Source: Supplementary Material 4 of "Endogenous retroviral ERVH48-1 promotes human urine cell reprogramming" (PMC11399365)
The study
The authors reprogram human urine cells from two healthy donors (P and L) into induced pluripotent stem cells (UiPSCs) with non-integrating plasmids, with or without added ERVH48-1, a protein-coding endogenous retroviral gene. They then test the quality of the resulting lines and put them through differentiation protocols for several cell types.

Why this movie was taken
It is part of the test of mesodermal differentiation. The culture comes from line UiPSC-LE (donor L, reprogrammed with ERVH48-1 added) after a cardiac differentiation protocol (CHIR99021, then IWP2, then cardiomyocyte maintenance medium). Companion movies show the H1 embryonic stem cell line and the other three UiPSC lines. The text discusses these cultures at day 15, but the exact day of this movie is not stated. One panel, transmitted light; no fluorescent marker is mentioned. The blue circle and cross are an overlay on the image, not part of the sample. Frame interval, playback speed and scale are not given.

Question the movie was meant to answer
Does the culture show any movement of its own, and if so, where in the field and with what pattern over time?

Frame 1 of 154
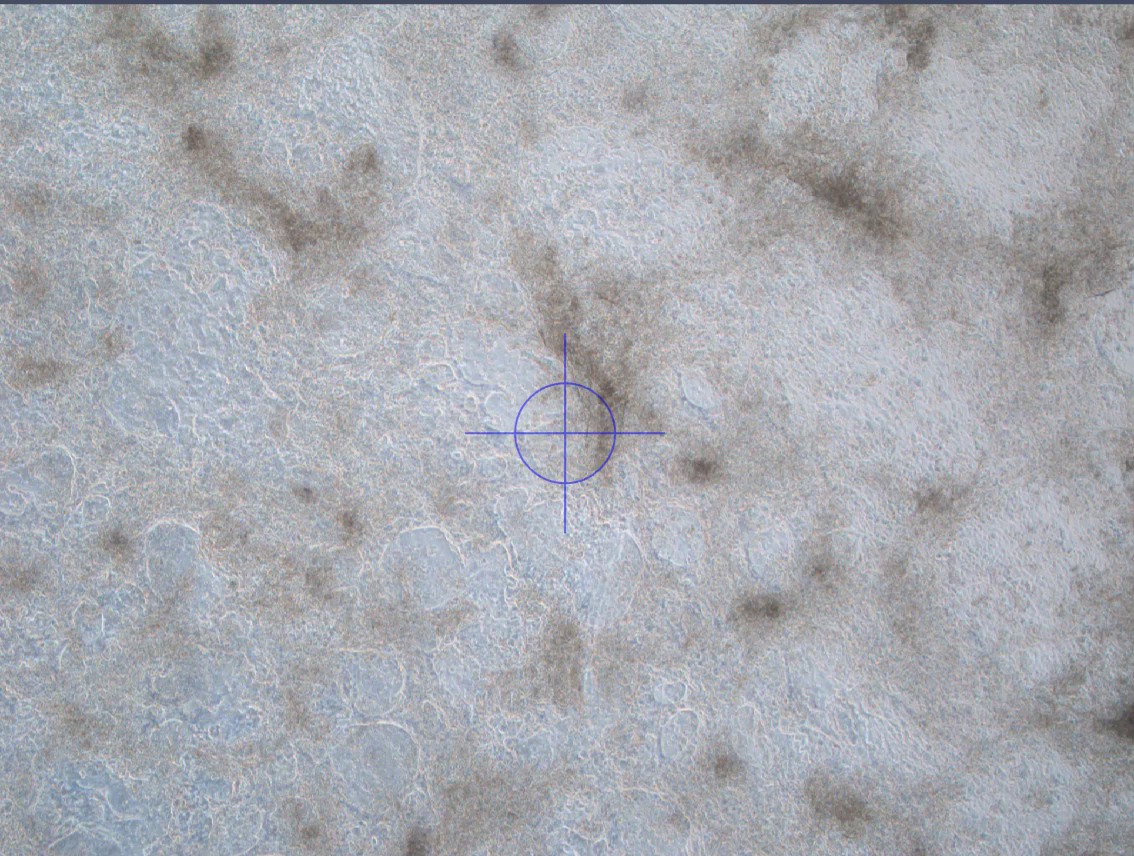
This is a dense sheet of cells derived from reprogrammed human urine cells and pushed toward heart muscle. In this protocol CHIR99021 inhibits GSK3 and so activates Wnt signalling, steering pluripotent cells into mesoderm; IWP2 then blocks Wnt secretion, which favours the cardiac fate. From other work, the resulting immature cardiomyocytes depolarise by themselves. Calcium enters, triggers further release from the sarcoplasmic reticulum, and makes the sarcomeres shorten, while gap junctions pass the excitation on so that coupled cells beat together. The movie asks whether this culture does so, and whether any beating is local or shared across the sheet.

The cells now form a confluent but uneven layer. They have piled into dense ridges and clumps that transmit less light, including the one beside the overlaid cross and another toward the upper right, joined by thinner tissue. Between these lie paler, flatter areas, some with rounded, sharply outlined borders that are probably flat non-muscle cells or thin patches in the sheet. Dense ridges are often where beating appears in such cultures, but clumps can also hold other cell types or dying cells, and without a marker this frame cannot identify cardiomyocytes. A single frame also cannot show contraction, so it serves as the reference position for any later displacement.

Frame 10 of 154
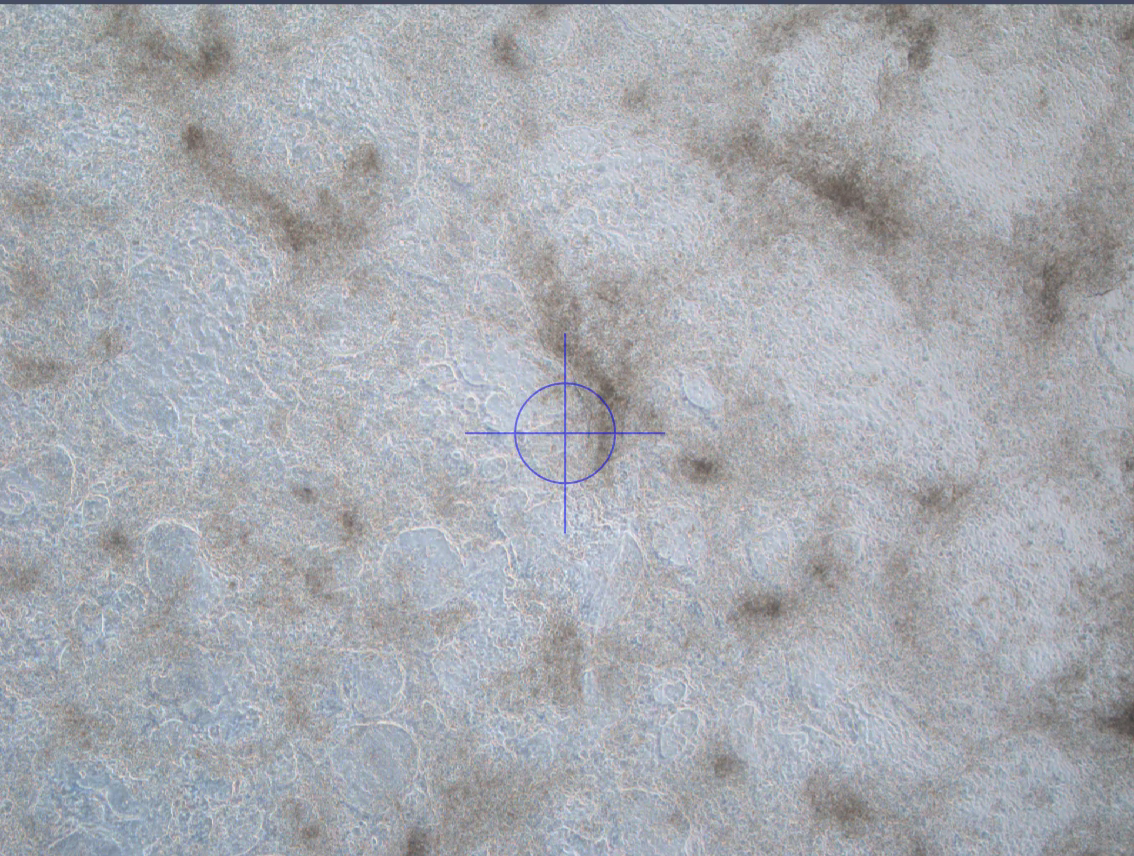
The sheet is moving slightly from the start, probably as the tail of a contraction that began before the movie. Over frames 1 to 7 the pale oval and the small clump slide together away from the flatter tissue across the cross, by a few hundredths of the oval's own length, then stop. The upper-right ridge moves a little further, away from the central ridge, and is still moving at frame 10. The overlaid cross stays fixed and different parts of the sheet travel different distances, so this is tissue strain rather than a shift of the whole dish.

A slow glide that ends in stillness fits cardiomyocytes finishing relaxation: calcium returns to the stores, cross-bridges detach, and stretched neighbours spring back. The upper-right ridge does not stop with the rest, which could be its own relaxation running late or the first sign of a new pull there. One slide in one direction is not a beat, and slow settling could look similar. A fast pull followed by a return of the same structures would be needed.

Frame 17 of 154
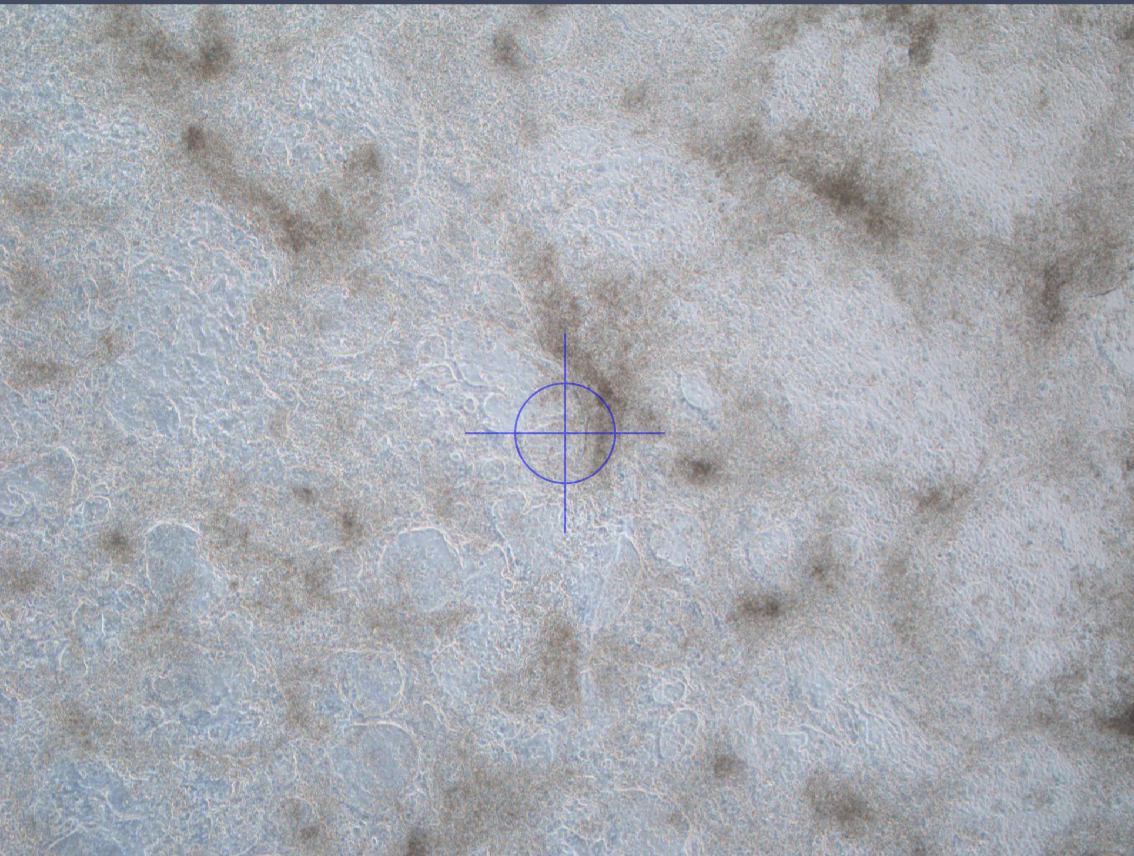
The sheet contracts. Around frames 14–15 the tissue around and just below the cross jumps toward the dark patch below the cross and the flatter cells beside it, by roughly a tenth of the pale oval's length, and stays there through frame 17. The central ridge, the oval and the small clump are carried the same way by about half that distance. They move together, so their spacing barely changes and the pull is easy to miss. The upper-right ridge and the tissue beyond it move the opposite way, toward the nearby edge of the field, starting two or three frames earlier. The rounded borders across the cross shift much less.

A fast pull shared by separated regions fits coupled cardiomyocytes shortening as calcium rises. Movement converges on the edge of the dark patch below the cross, so contractile cells probably lie there and the central ridge is at least partly passenger. A second pull lies toward the field edge beyond the upper-right ridge, and the pale tissue between the two is stretched. Repeated and dropped frames in the file limit the timing to a frame or two.

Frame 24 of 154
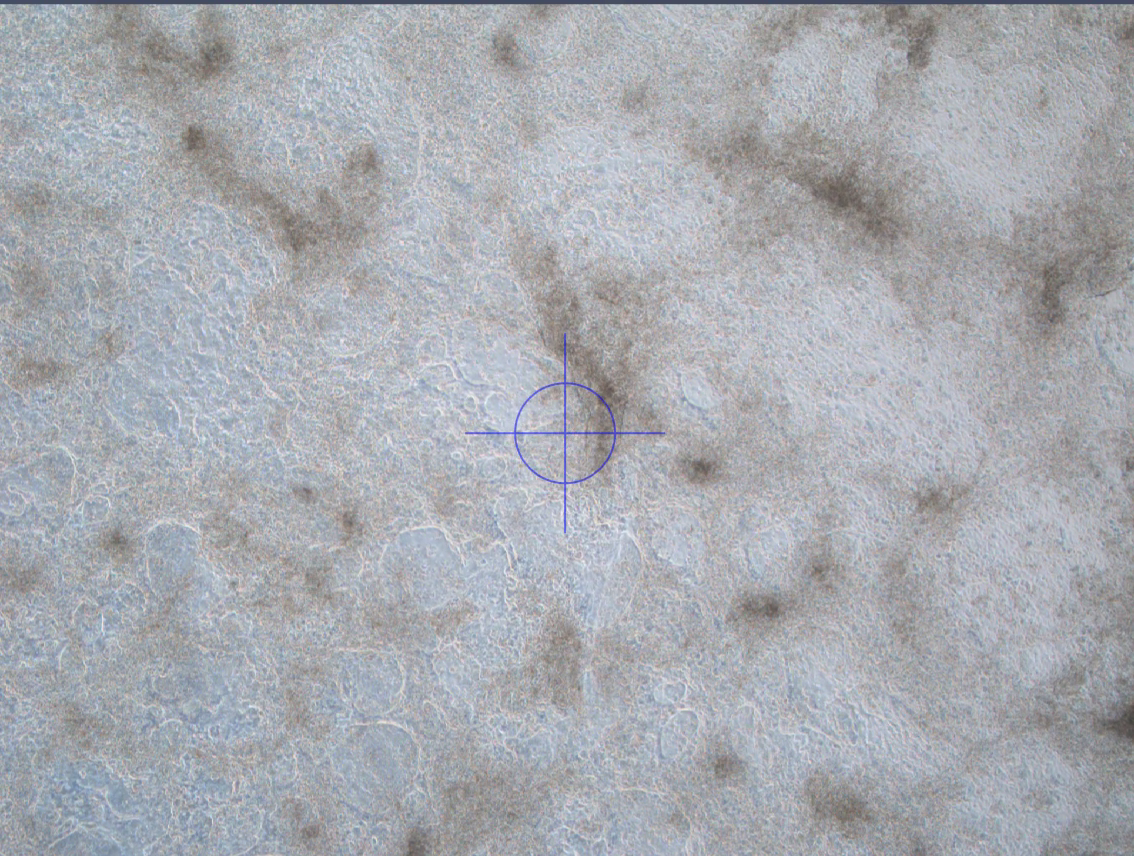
The sheet relaxes, completing the first visible beat. The tissue below the cross holds its contracted position until about frame 20, then slides back and is most of the way home by frame 24. The central ridge, the pale oval and the small clump follow it more slowly. The tissue beyond the upper-right ridge also returns, while the ridge itself swings toward the central ridge and by frame 24 sits nearer to it than before the contraction.

A quick pull, a short hold and a slower return of the same structures is what muscle contraction predicts, and settling or a focus change would not reverse in this way. As calcium is pumped back into the sarcoplasmic reticulum and cross-bridges detach, stretched neighbours recoil. The inward swing of the upper-right ridge comes when the pull beyond it has let go but the oval and small clump are still displaced, so it is probably being dragged by the tissue between the ridges. Shortening of its own cells at this later moment would look the same. No marker separates the two.

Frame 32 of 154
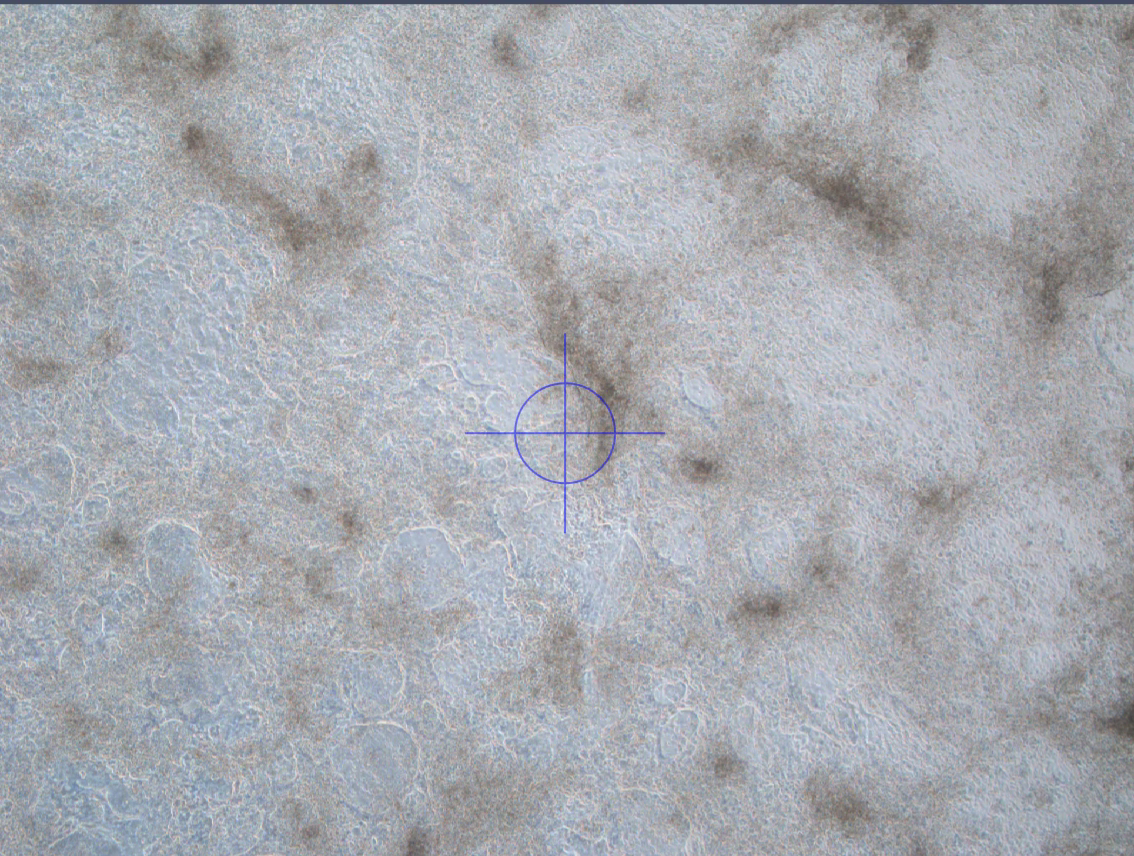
The sheet finishes relaxing and comes to rest. The pale oval, the small clump and the upper-right ridge, still displaced at frame 24, glide back, and by about frames 29–32 they lie almost exactly where they were just before the contraction. The tissue beyond the upper-right ridge is also back in place. The last part of the return is slow, and then nearly all movement stops.

The return to the same resting position shows that the strain was elastic: cells stayed attached to one another and to the dish and nothing migrated. The quiet phase fits cardiomyocytes with low calcium and detached cross-bridges, while in the pacemaker-like cells the membrane probably drifts back toward threshold. From other work, immature stem cell-derived cardiomyocytes are able to do this without outside stimulation. One complete cycle shows contraction and relaxation but not yet a rhythm; a second pull with the same layout would.

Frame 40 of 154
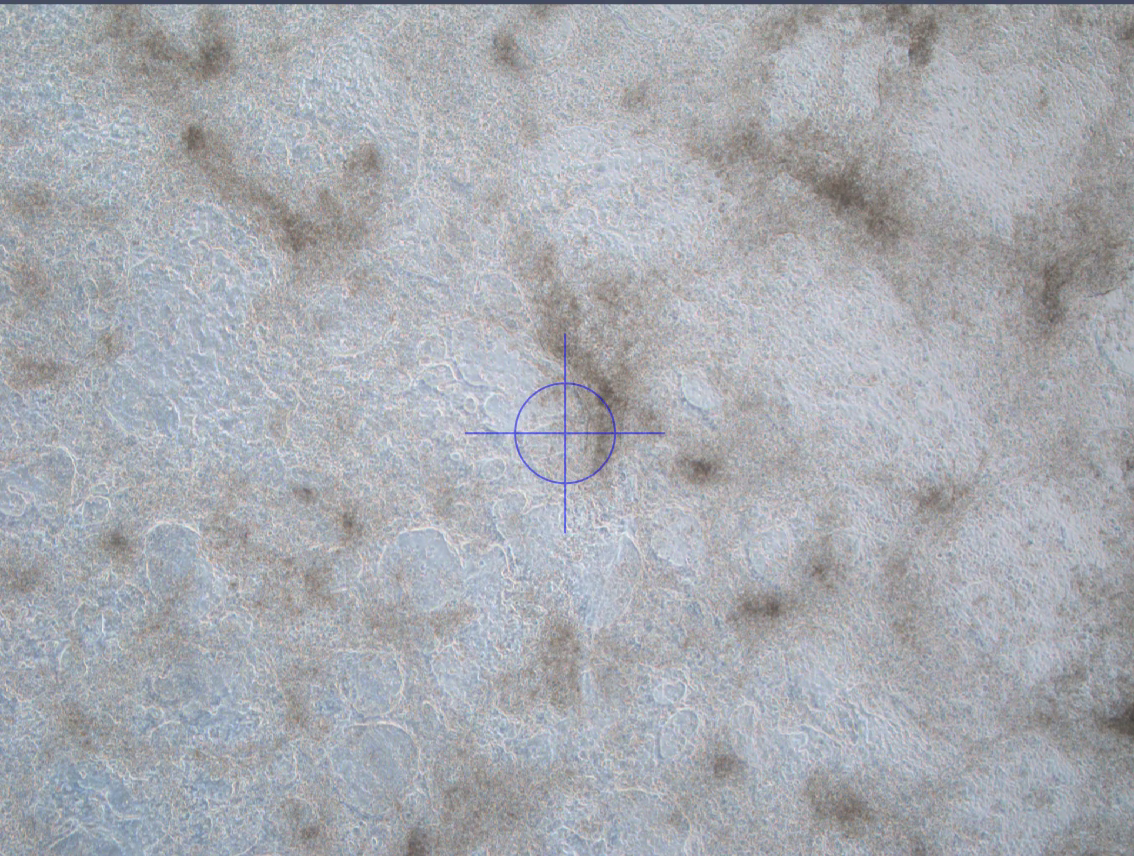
The sheet contracts a second time, with the same layout as the first. The upper-right ridge and the tissue beyond it start moving from about frame 33 and are half-way displaced by about frame 36. The tissue around and below the cross follows near frame 38, again pulled toward the dark patch below the cross, carrying the central ridge, the pale oval and the small clump. The rounded borders across the cross give a small, brief shift of their own. Half of the pull is reached about 24 frames after the same point in the first beat.

The repeat of the same map of movement makes spontaneous beating the best explanation. Cardiomyocytes depolarise again, calcium rises, sarcomeres shorten, and attached cells are drawn along. The upper-right side leads the centre by one or two frames, which could mean excitation reaches it first. In hiPSC-cardiomyocyte sheets, however, contraction starts at several sites and need not follow the order of excitation (PMC7511828), so this lead does not locate a pacemaker.

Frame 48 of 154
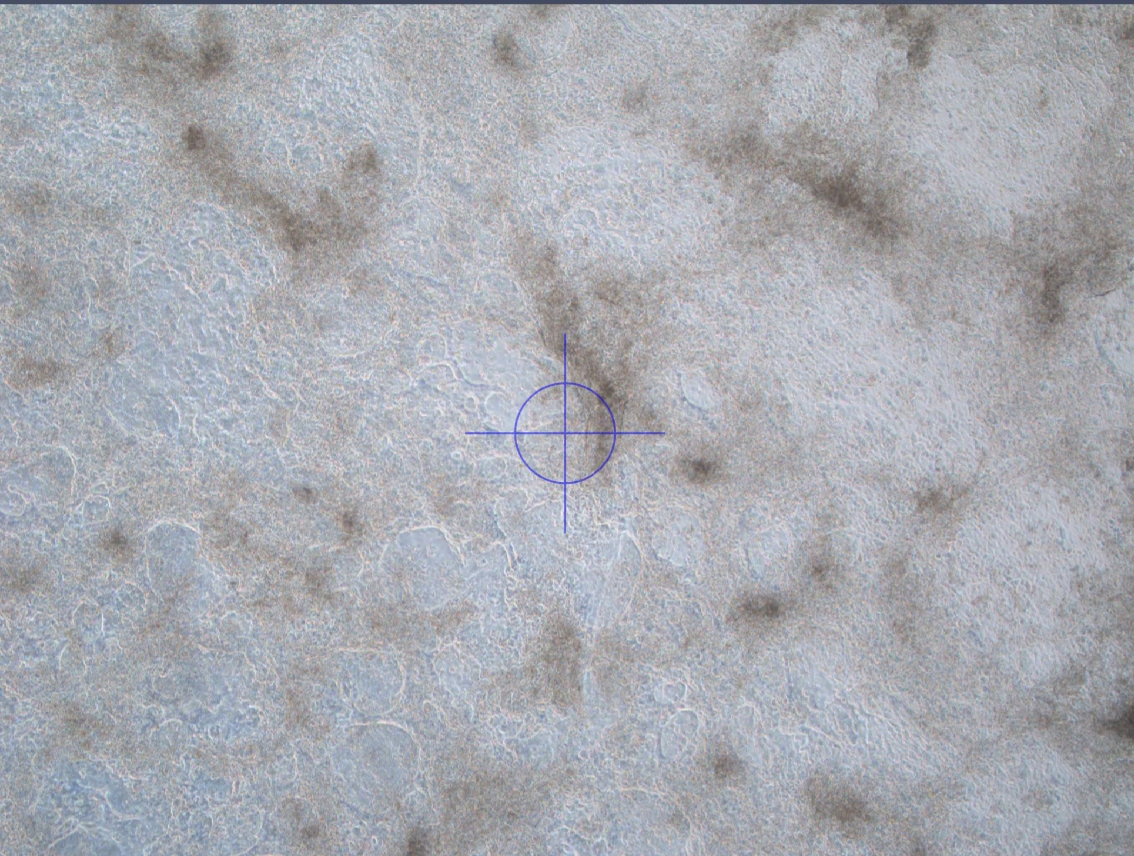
The second beat reaches its peak and relaxes. The tissue below the cross stays at full displacement through about frames 41–44, and by frame 47 is half-way back; the central ridge and the small clump follow, with the pale oval last. The tissue beyond the upper-right ridge lets go at about the same time, and the ridge itself swings toward the central ridge by frame 48, as it did near frame 24.

The order repeats: pull, hold, release, with the upper-right ridge moving inward only as the rest relaxes. That makes its inward swing part of the cycle rather than noise. It is probably dragged by the stretched tissue between the ridges once the pull beyond it ends, though late shortening of its own cells cannot be excluded. The hold before release would fit calcium staying high for several frames before it is cleared, but calcium was not imaged, and without a frame interval the durations cannot be compared with known values.

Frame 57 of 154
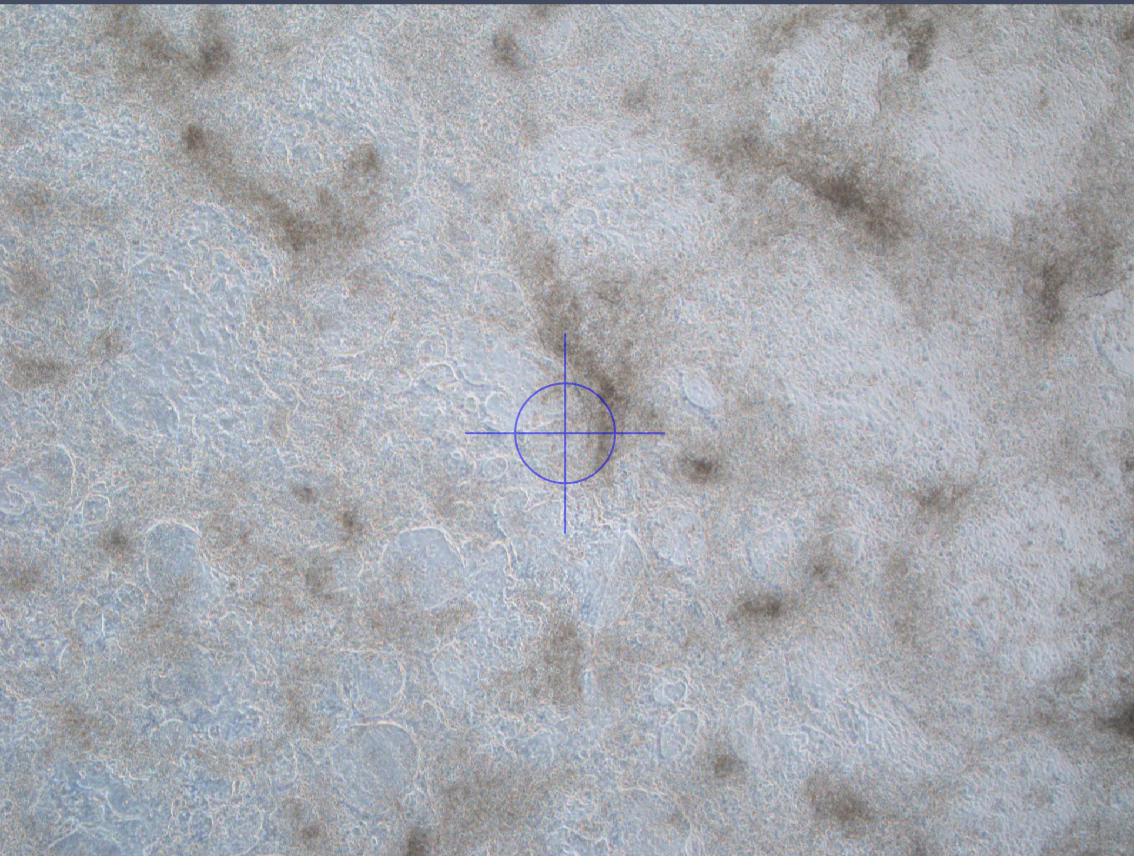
The sheet returns to rest after the second beat. The pale oval and the small clump complete their slow slide back by about frame 54, and the tissue around the cross lies again where it was before each earlier contraction. The outer clump beyond the upper-right ridge is also back in place. Only the upper-right ridge is moving by frame 57, now drifting away from the central ridge.

Cardiomyocytes around the cross are probably relaxed here, with calcium low, and recharging toward the next depolarisation. The upper-right ridge also moved outward before the centre jumped in the first two beats, so its drift may be the early part of another contraction. The cells responsible could lie beyond the ridge, toward the edge of the field, since the tissue there moves more than the ridge did. Two matching cycles, each followed by rest, already make a slow settling of the culture an unlikely cause of the movement.

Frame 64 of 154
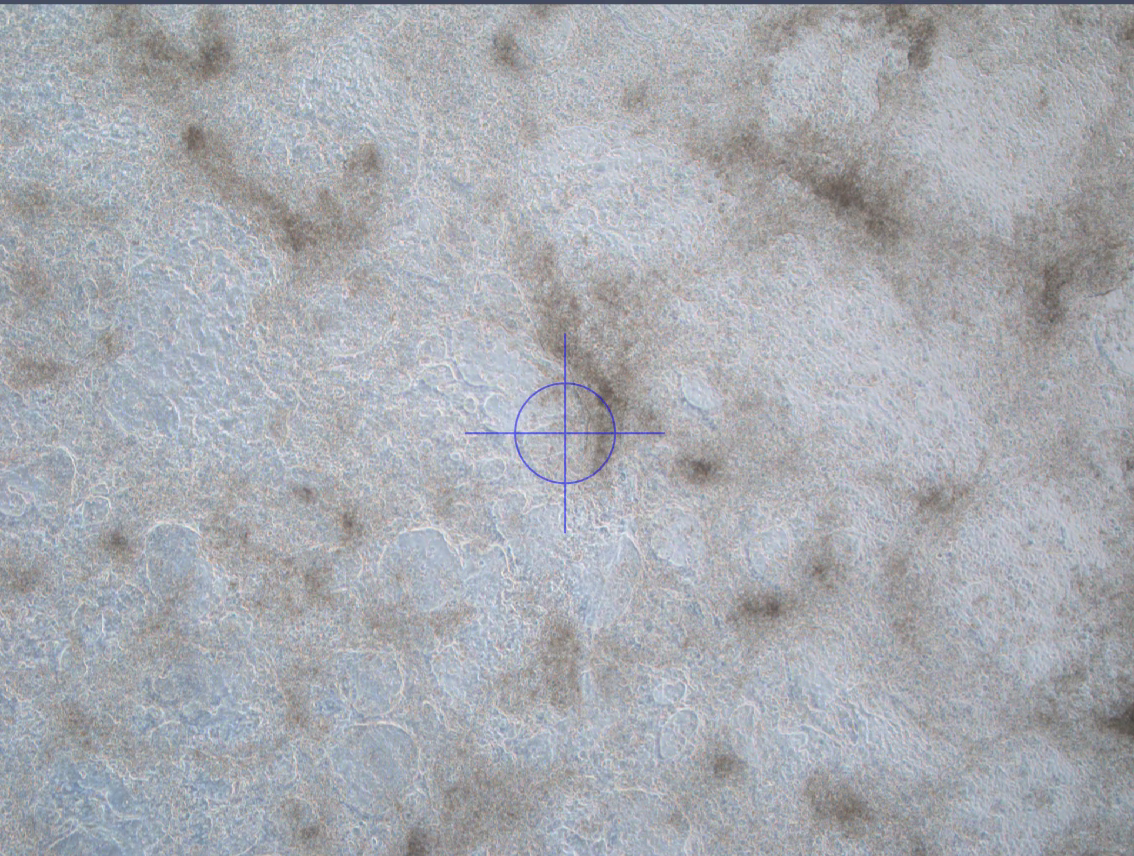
The sheet contracts a third time, but this beat is uneven. Around frame 62 the tissue below the cross is pulled toward the dark patch as strongly as before, again about 24 frames after the previous pull, and the central ridge, the pale oval and the small clump go with it. The tissue beyond the upper-right ridge moves less than half as far as in the first two beats. The rounded borders across the cross make their usual small shift.

The centre therefore keeps its rhythm and strength while the upper-right side weakens. Cardiomyocytes there may have been excited only in part, for instance because some were still refractory or because gap junctions carry the signal poorly in that direction. They may also have released less calcium. Alternatively, cells outside the field may have failed to pull. The difference between the regions suggests that the movement has more than one source, since a single pulling site would be expected to weaken everywhere together.

